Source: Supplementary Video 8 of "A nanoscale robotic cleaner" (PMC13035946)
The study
The authors build transparent silica discs, about 0.9 or 1.5 µm wide, containing gold nanorod antennas. They drive them in water with a weakly focused near-infrared laser (about 980 nm), change its polarization to steer them, and test how they interact with bacteria.

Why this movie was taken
One robot is operated in a bacterial suspension of relatively low concentration. The main text calls it a microrobot, the video list a nanorobot, so its size is unsure. The experiments used Escherichia coli (rods) and Staphylococcus carnosus (spheres) mixed in water; the species are not stated for this movie. Single-panel colour-camera view through a 100x oil objective; no fluorescent marker is described. The liquid cell is about 165 µm deep, so objects may be out of focus. The blue dashed circle marks the laser spot. Printed text gives laser on/off and an arrow gives polarization. The stage can also be moved, which would shift the whole field. Scale bar 5 µm. Camera 30 frames per second; no clock is printed and playback speed is not stated.

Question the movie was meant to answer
How do bacteria near the robot, and at different heights in the liquid, behave as the laser and the robot's position are changed?

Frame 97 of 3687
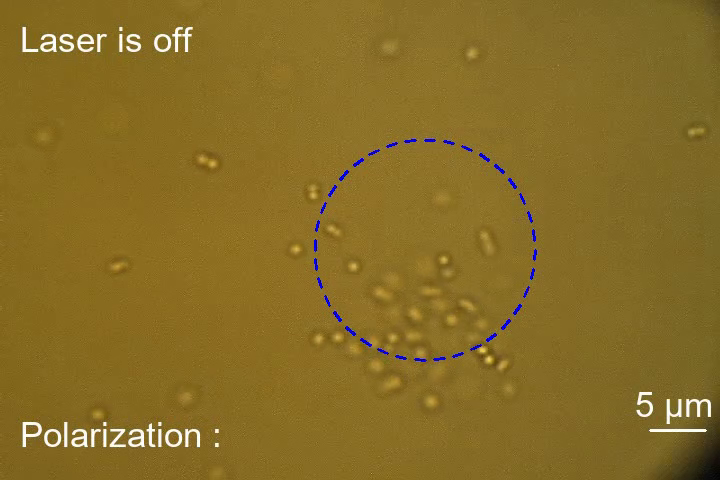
The system is a sparse suspension of bacteria in water, sharing a deep liquid cell with one light-driven silica disc. The cells here are unlabelled and seen by refraction. Some are short rods about 2 µm long, others are round cells or touching pairs about 1 µm across. This fits the study's *E. coli* and *S. carnosus* mixture, although shape alone cannot prove species, and a rod seen end-on also looks round. Staphylococci lack flagella and move only by Brownian motion and flow; *E. coli* can swim, but a single frame cannot show whether any do.

The experiment asks whether the lit robot moves its neighbours. Its gold antennas scatter light to propel it, but they also absorb some and warm the water, so heat-driven flow, thermophoresis, optical forces or the robot's wake could all act on cells.

The laser is now off, yet the cells are not evenly spread. Some thirty or more form a loose cloud about 15 µm wide across the lower edge of the laser spot, with few elsewhere. Most are separated, and their differing blur puts them at several heights, so this is not a compact aggregate. Diffusion should disperse such a cloud within roughly a minute, so it probably remains from earlier illumination. I cannot confidently pick out the robot.

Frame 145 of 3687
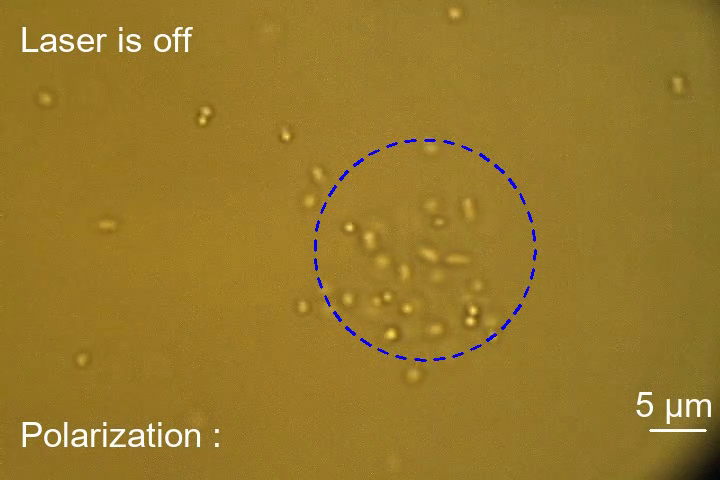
With the laser off, the bacteria behave as passive particles jostled by thermal motion. The cells wander only a little relative to one another, while rods and touching pairs turn freely. The isolated pair outside the upper left of the spot swings from oblique through horizontal to nearly upright. If playback is real time, that takes about 1.6 s, consistent with rotational Brownian motion of a free 2 µm dumbbell. No clearly followed rod makes a swimming run, although motile *E. coli* typically cover about 20 µm per second, roughly the spot's width. These rods are therefore probably not swimming.

Late in the interval, the cloud moves about 4 µm up into the spot. Distant, isolated cells and cells at different heights make nearly the same shift, which points to stage movement rather than attraction. The cloud stays recognisable, as expected if slow diffusion has not yet had time to disperse it.

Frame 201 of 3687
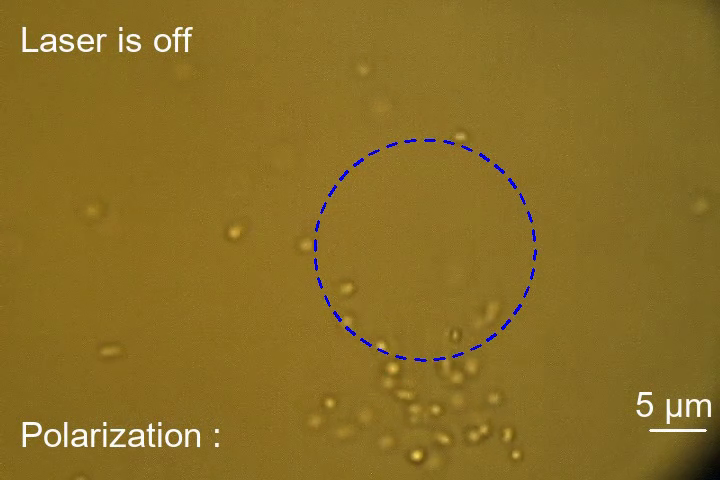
With the laser still off, the bacteria stay passive, and their large displacement comes from moving the stage rather than from a cell response. After a further small upward shift, the cloud and the isolated cells beyond it jump about 8 µm downward together, within roughly 0.3 s at real-time playback, then about 3 µm more in the same direction. Near-equal displacement of rods, round cells and cells at different heights argues against swimming or attraction to a centre. The cloud now sits mostly below the spot, which is left nearly free of in-focus cells, perhaps to set up the next illumination.

Within this shared movement, thermal motion keeps rearranging the cells by a micrometre or two, as expected for bacteria-sized particles over about 2 s. The isolated pair shrinks to a single bright spot, reappears horizontal, then looks single again, probably by tumbling end-on toward the viewer. The cloud remains loose, with no sign of cells adhering into a clump.

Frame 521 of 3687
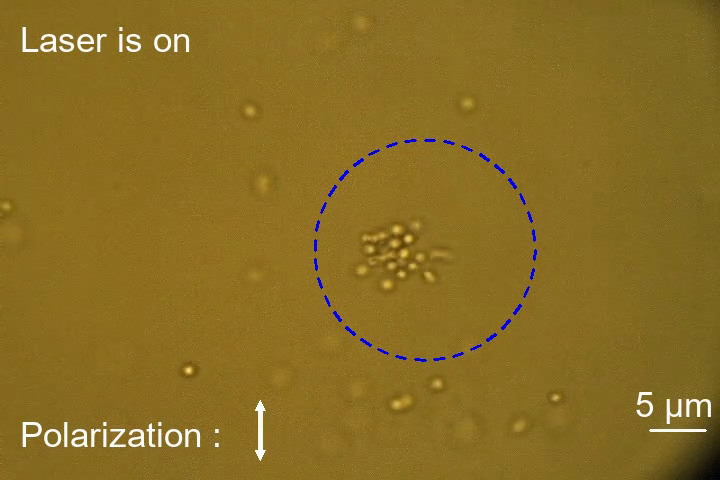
Once lit, a self-propelled particle darts out of the bacterial cloud and becomes the centre of a gathering group. It is almost certainly the robot. It sits near the cloud's edge as a faint dark ring while the laser is off, then appears as a dark dot that runs about 10 µm in 0.7 s at real-time playback, at right angles to the horizontal polarization, and stalls nearly 4 µm beyond the spot's centre. Isolated cells outside barely shift, so flow did not carry it. The stall suggests that thrust is balanced by a pull toward the beam.

About ten rods and round cells travel roughly 5 µm from the spot's lower margin, too directed for diffusion. They collect first behind the robot, which drops back some 3 µm to meet them about 2.3 s after illumination begins and persists as a dark-centred ring among them. Both shapes are collected without visible swimming, so physical transport is likelier than chemotaxis: heat-driven flow, thermophoresis or optical forces.

Under vertical polarization the group reaches about 20 cells, 7-8 µm wide. Background cells shift about 6 µm one way and back; the group is carried 3-5 µm each time but stays in the spot, so its hold is loose.

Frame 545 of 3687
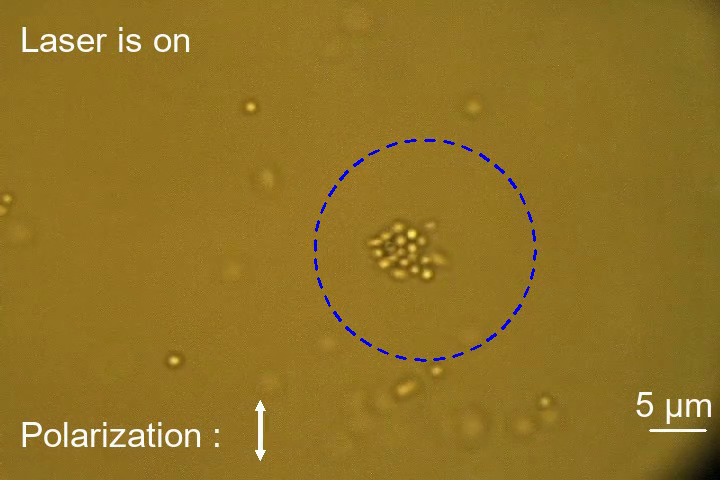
The lit system is packing its captured bacteria more tightly. In about 0.8 s at real-time playback, the raft shrinks from roughly 8 by 6 µm to 7 by 5 µm, with no clear change from about 20 cells. Stragglers along its lower-left edge move in first, and the elongated cell on the far side then draws closer. This convergence from different sides points to inward transport, not a stage shift. Cells outside move only 1 µm or so in mixed directions, which Brownian motion alone could explain, so capture is now weak or slow beyond the spot.

The cells remain individually distinct and keep adjusting their places, so they are probably crowded together rather than stuck. Their packing centre lies nearly 2 µm from the drawn spot centre. A local attractor such as the heated robot could explain this, but so could a beam that peaks off-centre. A dark-centred, ring-like object inside the raft is probably the robot, because the swimming dark dot was enclosed by cells as just such a ring, although crowding prevents unbroken tracking.

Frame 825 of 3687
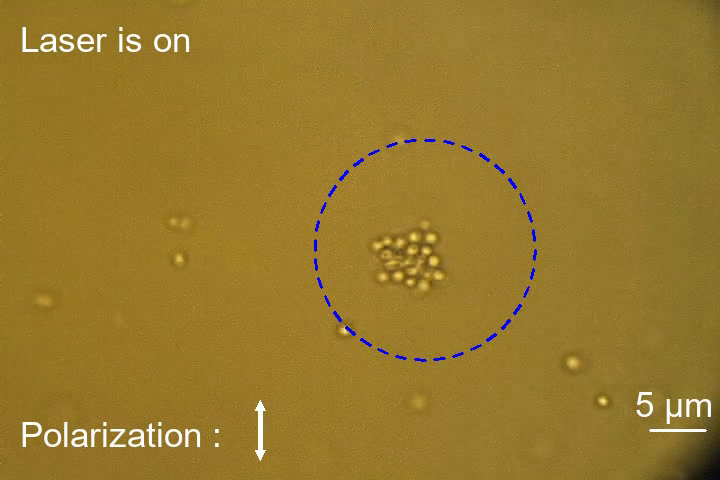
The lit system now holds its captured bacteria while the surrounding fluid sweeps past, and it catches more from upstream. Over about 3 s at real-time playback, isolated cells well apart, and the remnant cloud, shift about 15 µm in one direction, in bursts, probably by stage movement. The raft is carried by about 2 µm in the sharpest bursts and comes back each time, so the force on its cells exceeds the drag of flow averaging near 5 µm/s.

A small touching pair drifts in over the spot's upstream margin. When the drift pauses it still moves about 1 µm inward in a quarter-second, and it then joins the raft, which points to attraction and not just collision.

Mid-shift, rods and a bright round cell trail on the raft's downstream side. Once the background slows, the raft regroups to about 6-7 µm across, with little over 20 cells, whose shifting positions argue against firm adhesion. The ring-like object, probably the robot, persists on the upstream side, as expected of a carrier with a trailing cluster. Cells at the spot's margin afterwards wander or change focus without steady inward travel, so attraction at this distance is weak. Fewer elongated outlines in the raft could mean rods have tilted end-on.

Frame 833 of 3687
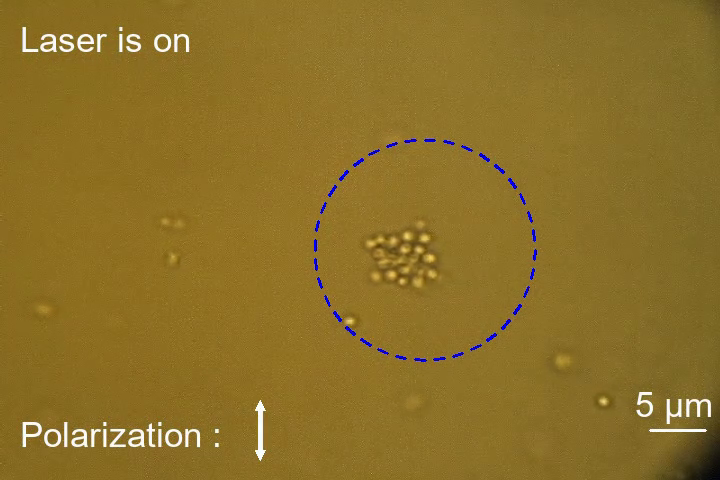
The captured bacteria shift together as a loose but coherent group. Over about 0.27 s at real-time playback, the raft moves roughly 0.5 µm sideways, away from the spot's centre, with about 20 cells keeping almost the same neighbours. Independent Brownian steps could move one cell this far, but not twenty in parallel, so a shared carrier is likely: a small flow, a slight stage shift, or the robot drifting and taking its cluster along.

The loose trio and two of the blurred cells outside shift a similar or slightly larger distance the same way, which favours common drift over self-propulsion. One sharp cell beyond the spot barely moves, however, so the drift is not proven to be uniform. A cell at the spot's lower margin goes the other way, about 0.7 µm inward; this could be attraction, but is still within thermal range. No cell clearly joins or leaves the raft.

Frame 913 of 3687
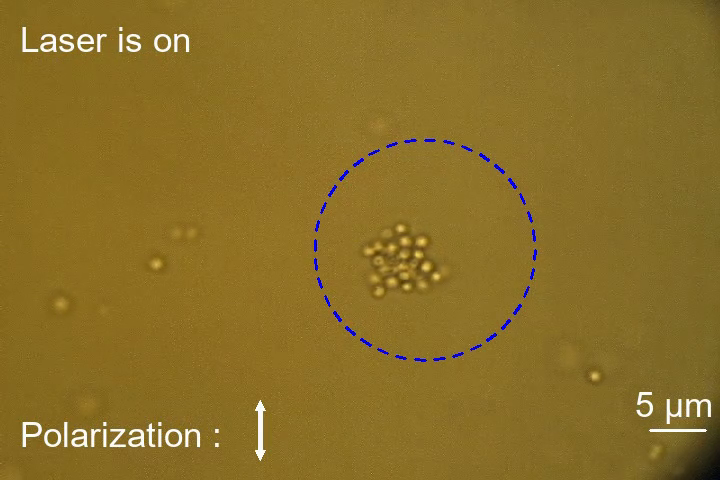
The lit system captures another bacterium from the margin of the spot. A bright, round-looking cell starts nearly 5 µm from the raft's nearest edge and moves inward at about 1-3 µm/s (assuming real-time playback), fastest over the last few micrometres. It joins the lower-left edge after about 2.2 s, and its outline softens on approach, suggesting a small change in height.

Free diffusion would typically carry such a cell about 2 µm in this time, so this steady approach of about 4 µm suggests attraction that strengthens near the raft. Its 0.7 µm inward step in the last interval now looks like the start of capture, and my suggestion that attraction is weak at this distance needs softening.

A shared current is unlikely: members of the trio outside separate in different directions, while a blurred cell on the other side mainly defocuses. The raft stays in place with the ring-like object inside, but its members spread slightly and rearrange, so they are still confined rather than firmly adhered. Heat-driven flow, thermophoresis and optical forces remain possible.

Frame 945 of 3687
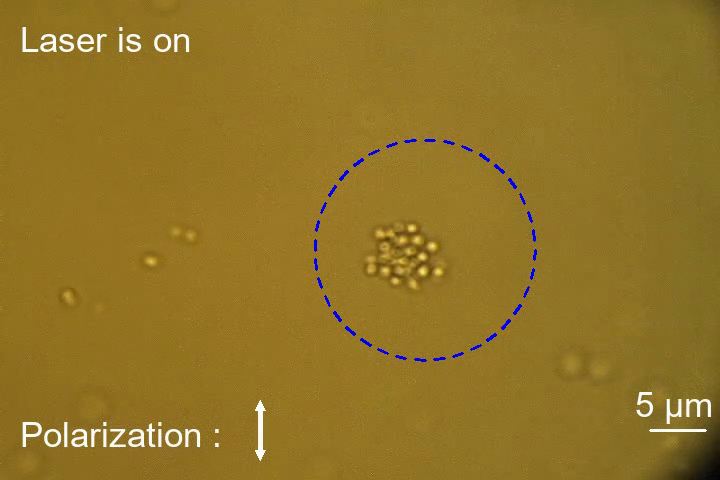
The lit system absorbs its latest recruit and then holds the group without visible capture. The cell just taken at the lower-left edge is drawn about 1 µm into the raft's lower row within roughly 0.2 s at real-time playback, faster than free diffusion would usually carry it. The raft then stays near 7 by 6 µm with slightly over 20 cells. Members swap small positions, so they still look confined rather than glued.

The ring-like object and its neighbours shift together by about 1 µm toward the upper side of the spot. Outside cells move in mixed directions, so a uniform stage shift explains this poorly; the robot may be carrying or settling with its cluster, but its identity remains unproven.

Free cells show thermal motion in height and angle: one blurs strongly while another, far on the opposite side, sharpens as the raft stays in focus. That second cell and one of the trio turn from round to elongated, probably rods tilting, so round outlines do not reliably mark cocci here.

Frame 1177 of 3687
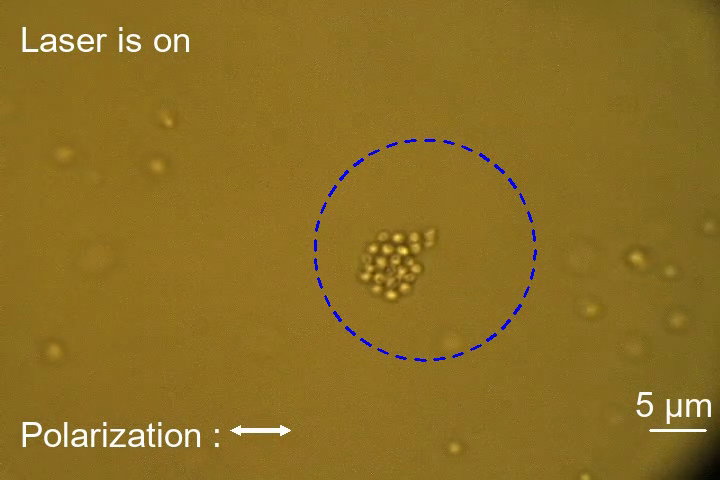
The captured bacteria behave like a flexible group on a soft tether, shown best when they are nearly thrown out of it. Just after polarization turns horizontal, isolated cells on both sides jump 5-6 µm one way within about 0.25 s at real-time playback, most likely by stage movement. The raft is carried 4.5 µm with them to the spot's margin, then returns about 3.5 µm within 1 s while the outside cells stay almost still. This is a real restoring movement, although robot thrust under the new polarization could contribute.

During the return, a blurred cell above the raft sharpens, so it probably changes height, and joins the raft's upper edge within about 1 s: a capture between levels.

The outside cells then stream roughly 16 µm the other way. The raft yields a little over 2 µm, and shifts back a similar distance once the background stops. The main body narrows from about 7 to 5.5 µm and its round-looking cells become more evenly spaced, as crowding under an inward force would produce. An elongated cell, probably a rod, stays loosely attached at the downstream edge. Several members now look ring-like, so the robot can no longer be singled out.

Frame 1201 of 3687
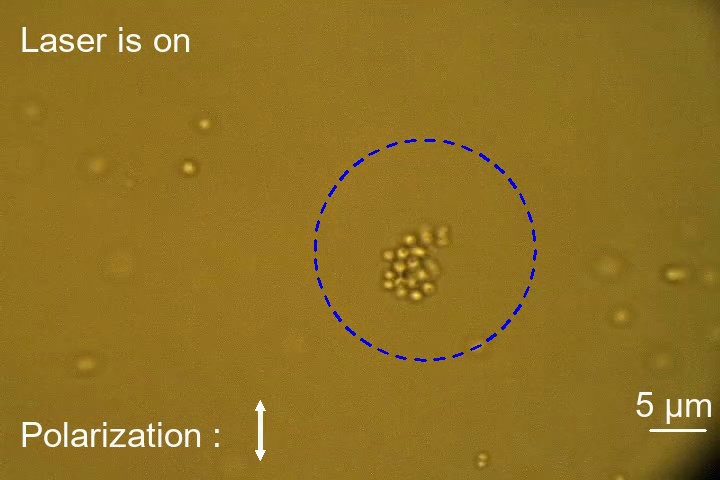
The captured group is first carried along with its surroundings and then held while they keep moving. As the polarization passes through circular to vertical, the raft and isolated cells on both sides travel about 1.5-2 µm together within roughly 0.3 s at real-time playback. The distant cells then go another 1.5 µm or so, while the raft nearly stops, closer to the spot's centre. Movement this widespread is probably stage shift, not robot propulsion, although the new polarization might help stop the raft. The delayed hold fits a soft tether that resists only after some displacement.

The group deforms rather than moving as a rigid block: the rod at its upper edge shifts only about 1 µm while the main body moves about 2 µm toward it. A second elongated outline appears beside that rod, and a curved one along the raft's nearby side; these may be tilting rods, or the latter the disc edge-on. No capture or loss is clear. Outside, a cell below the spot resolves into an upright pair as it turns freely.

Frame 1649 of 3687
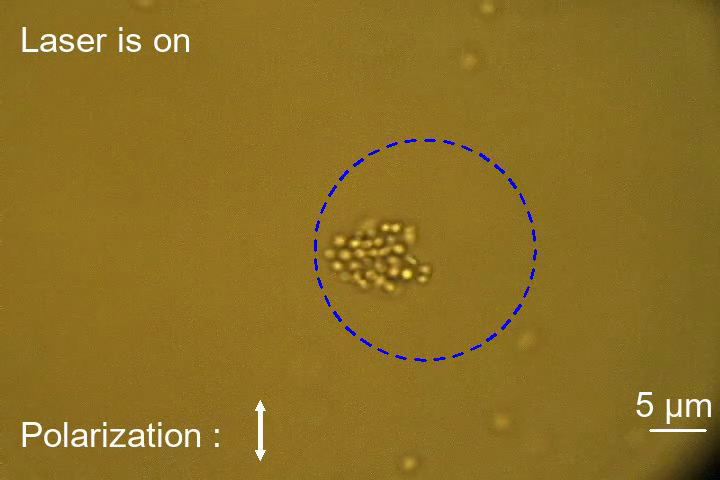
The lit system becomes a moving collector, sweeping new bacteria out of the surrounding suspension as the field drifts past. Over about 15 s at real-time playback, free cells at different distances and heights travel the same way in bursts that average roughly 2 µm/s, most likely through stage movement, while the captured group stays in the spot. It grows from about 20 to more than 30 visible cells, spreading from about 6 to 9 µm long.

Recruits arrive one after another on the upstream side. A pair reaches the edge first. A bright cell from the spot's margin follows within about 2 s and probably becomes the bright edge cell, having moved nearly 3 µm across the drift, which favours attraction over mere collision. Later a small blurred cell is carried in, sharpens, turns out to be elongated and stops at the edge, so capture may also draw cells between heights. Cells passing some 15 µm to the side stream on uncaptured.

The group is repeatedly set back downstream by a burst and partly recovers, until it lies at the spot's margin. Its larger drag may be stretching the tether, but no loss is clear.

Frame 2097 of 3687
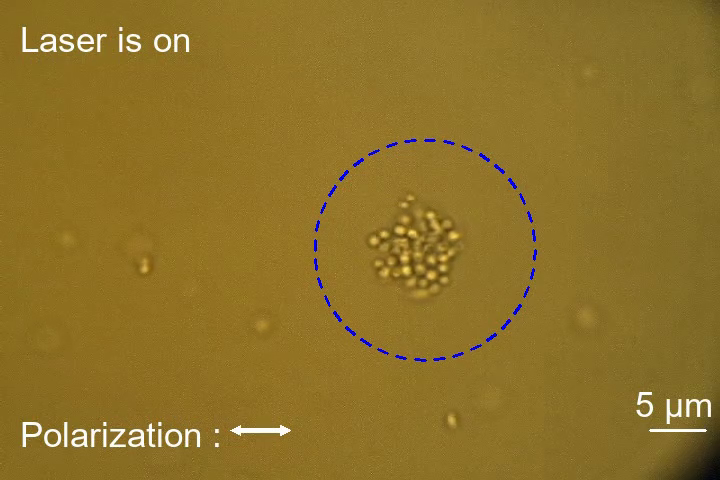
The lit system pulls its enlarged group back from the spot's margin and keeps feeding it. At real-time playback, the group moves about 3.5 µm toward the centre within 5 s as the surrounding drift turns from sideways to upward. It then sits some 2 µm downstream of the centre while free cells pass at nearly 3 µm/s, and settles back to the centre as that drift fades.

A new sideways drift, opposite to the earlier one, carries free cells about 11 µm in 2.3 s. Its first burst moves them 3.5 µm in 0.25 s and takes the group about 2.5 µm along; the group springs back more than 1 µm in the next quarter-second and then holds while the drift continues. This supports a restoring pull that takes time to act: fast bursts carry the group, slower drift leaves it behind.

The raft rounds up to about 8 µm across, with roughly 40 visible cells, and stays loose. An elongated cell from the spot's upstream margin travels about 8 µm with the drift, pauses above the raft, then moves the last 2 µm down to its edge against a slight upward drift. That final step points to attraction, after delivery by the flow. A pair later hangs from the same edge.

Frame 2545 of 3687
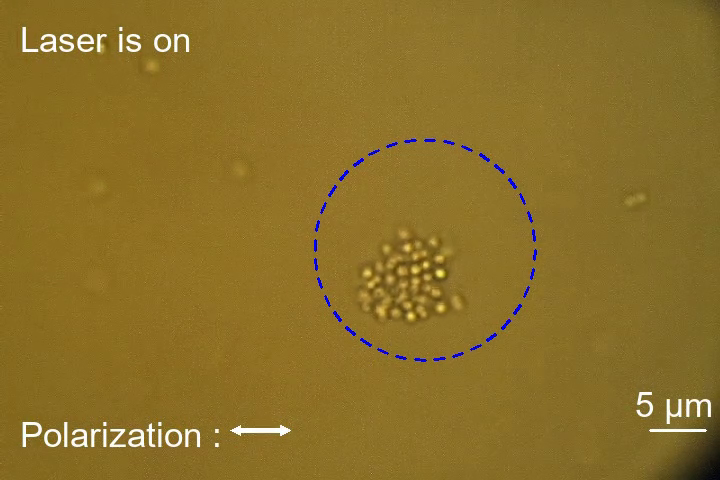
The lit system keeps its enlarged group confined while the surroundings are moved up slowly and down abruptly, so the group bobs. With polarization unchanged, isolated cells on both sides drift upward in bursts, and the raft rises only 1-2 µm at a time. Three times those outside cells drop 3-4 µm within about 0.5 s at real-time playback, most likely through stage movement, and the raft is carried down 2-3 µm with them, past the spot's centre. After the first two drops it climbs back over the following second or so while the outside cells stay nearly still. Inertia is negligible at this scale, so the crossings are not overshoot: the fast fluid movement carries the raft, and the pull then restores it.

The hold on edge cells is weak but reversible. Early on, a pair is drawn more than 2 µm off the raft's downstream edge by the upward drift and is back against it after the next drop. Other edge cells later trail off the same side and return.

An elongated cell below the spot is carried about 9 µm upward, blurs, and merges with the raft's lower edge, probably captured. About 40-45 cells remain, still separate and changing places, with no clear loss.

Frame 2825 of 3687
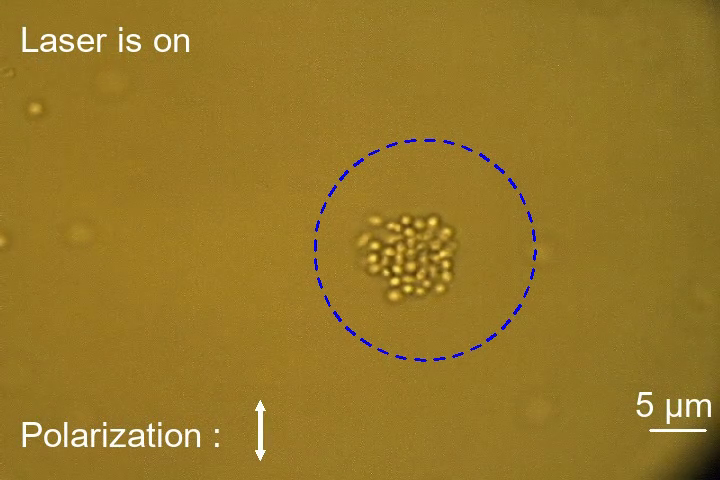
The captured group is knocked off the spot's centre and recovers by itself, before the polarization is changed. At real-time playback, the raft first rises nearly 3 µm within about 1.2 s while isolated cells on both sides move little. Those cells then drop about 4.5 µm in 0.5 s, most likely through stage movement, and carry the raft nearly 3 µm down again. It climbs back 2.5 µm within about 0.7 s, with little net movement outside, and is level with the centre about 1 s before the switch to vertical polarization. The climb is therefore recoil on a soft tether, not a turn of the robot with the new polarization, and the switch itself causes no clear jump.

The background later drifts sideways in bursts of up to 2.4 µm per quarter-second. The raft yields about 1 µm to each, then comes back as the drift pauses.

Its 40-45 or so cells keep changing places and tilt without clear gain or loss. A free elongated cell or pair is carried to the spot's margin, about 7-8 µm from the raft's edge, and blurs, so it probably changes height; it has not been captured, which suggests that attraction is weak at that distance.

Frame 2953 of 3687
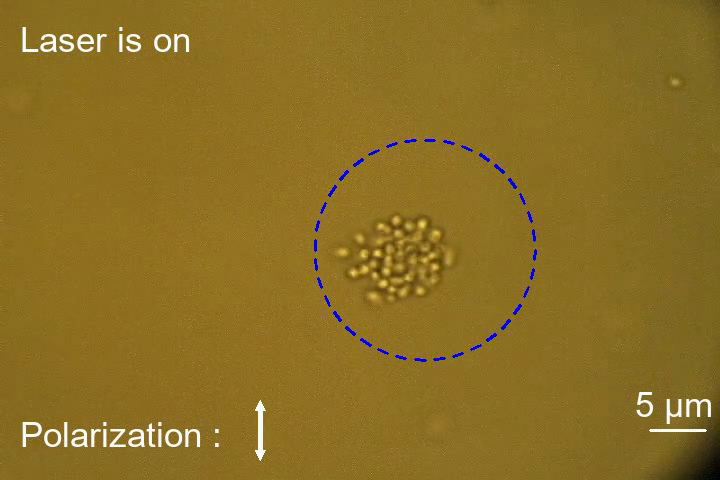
The lit system captures another cell delivered by the drift while holding its group against that drift. Over 4.3 s at real-time playback, isolated cells on both sides of the raft travel 8-9 µm the same way, probably through stage movement, in two fast bursts with a slower phase between. The raft slips about 1 µm, recovers most of that when the drift slows, then slips again with the second burst, as a soft tether would allow.

A blurred cell enters over the spot's upstream margin, reaches the raft's edge within about 3 s and stays there as an upright, elongated outline, probably a rod, while free cells move another 3-4 µm. Drift accounts for most of its approach; its stopping shows capture.

The whole raft briefly dims and blurs, then sharpens, so it probably changed height or the focus was adjusted. It also loosens from about 8 to 10 µm long as a rod and neighbours trail downstream, yet no loss is clear, which again argues against firm adhesion.

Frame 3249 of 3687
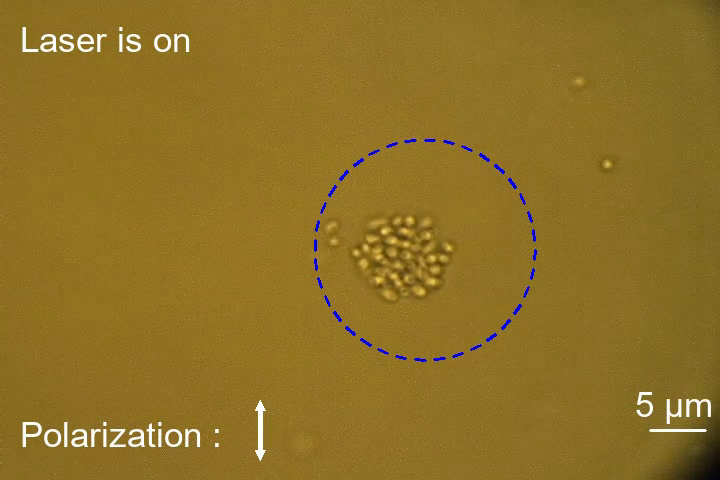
The lit system still holds most of its bacteria while the surroundings are swept back and forth, but its grip at the edge is limited. With polarization unchanged, isolated cells beside and below the spot reverse direction several times, covering 4-7 µm in 1-2 s at real-time playback, most likely through stage movement. The raft yields 1-2 µm to the slower sweeps but about 4 µm to the fastest, which moves free cells nearly 4 µm in 0.25 s and carries the raft across the spot's centre. Each time it returns toward the same side of the centre, as a soft tether would allow.

Reversible shedding occurs at one edge. A small touching pair hangs from the raft, then separates by about 1.5 µm, having moved roughly half as far as free cells, so it was probably still partly restrained. The next reversal brings the raft's edge back to it. After the final reversal, two cells again sit nearly 2 µm off the same side, perhaps that pair or other edge members. Such detachment favours weak attraction over adhesion.

About 40 cells remain in a main body 8-9 µm across. More outlines inside it look elongated, probably because rods have tilted.

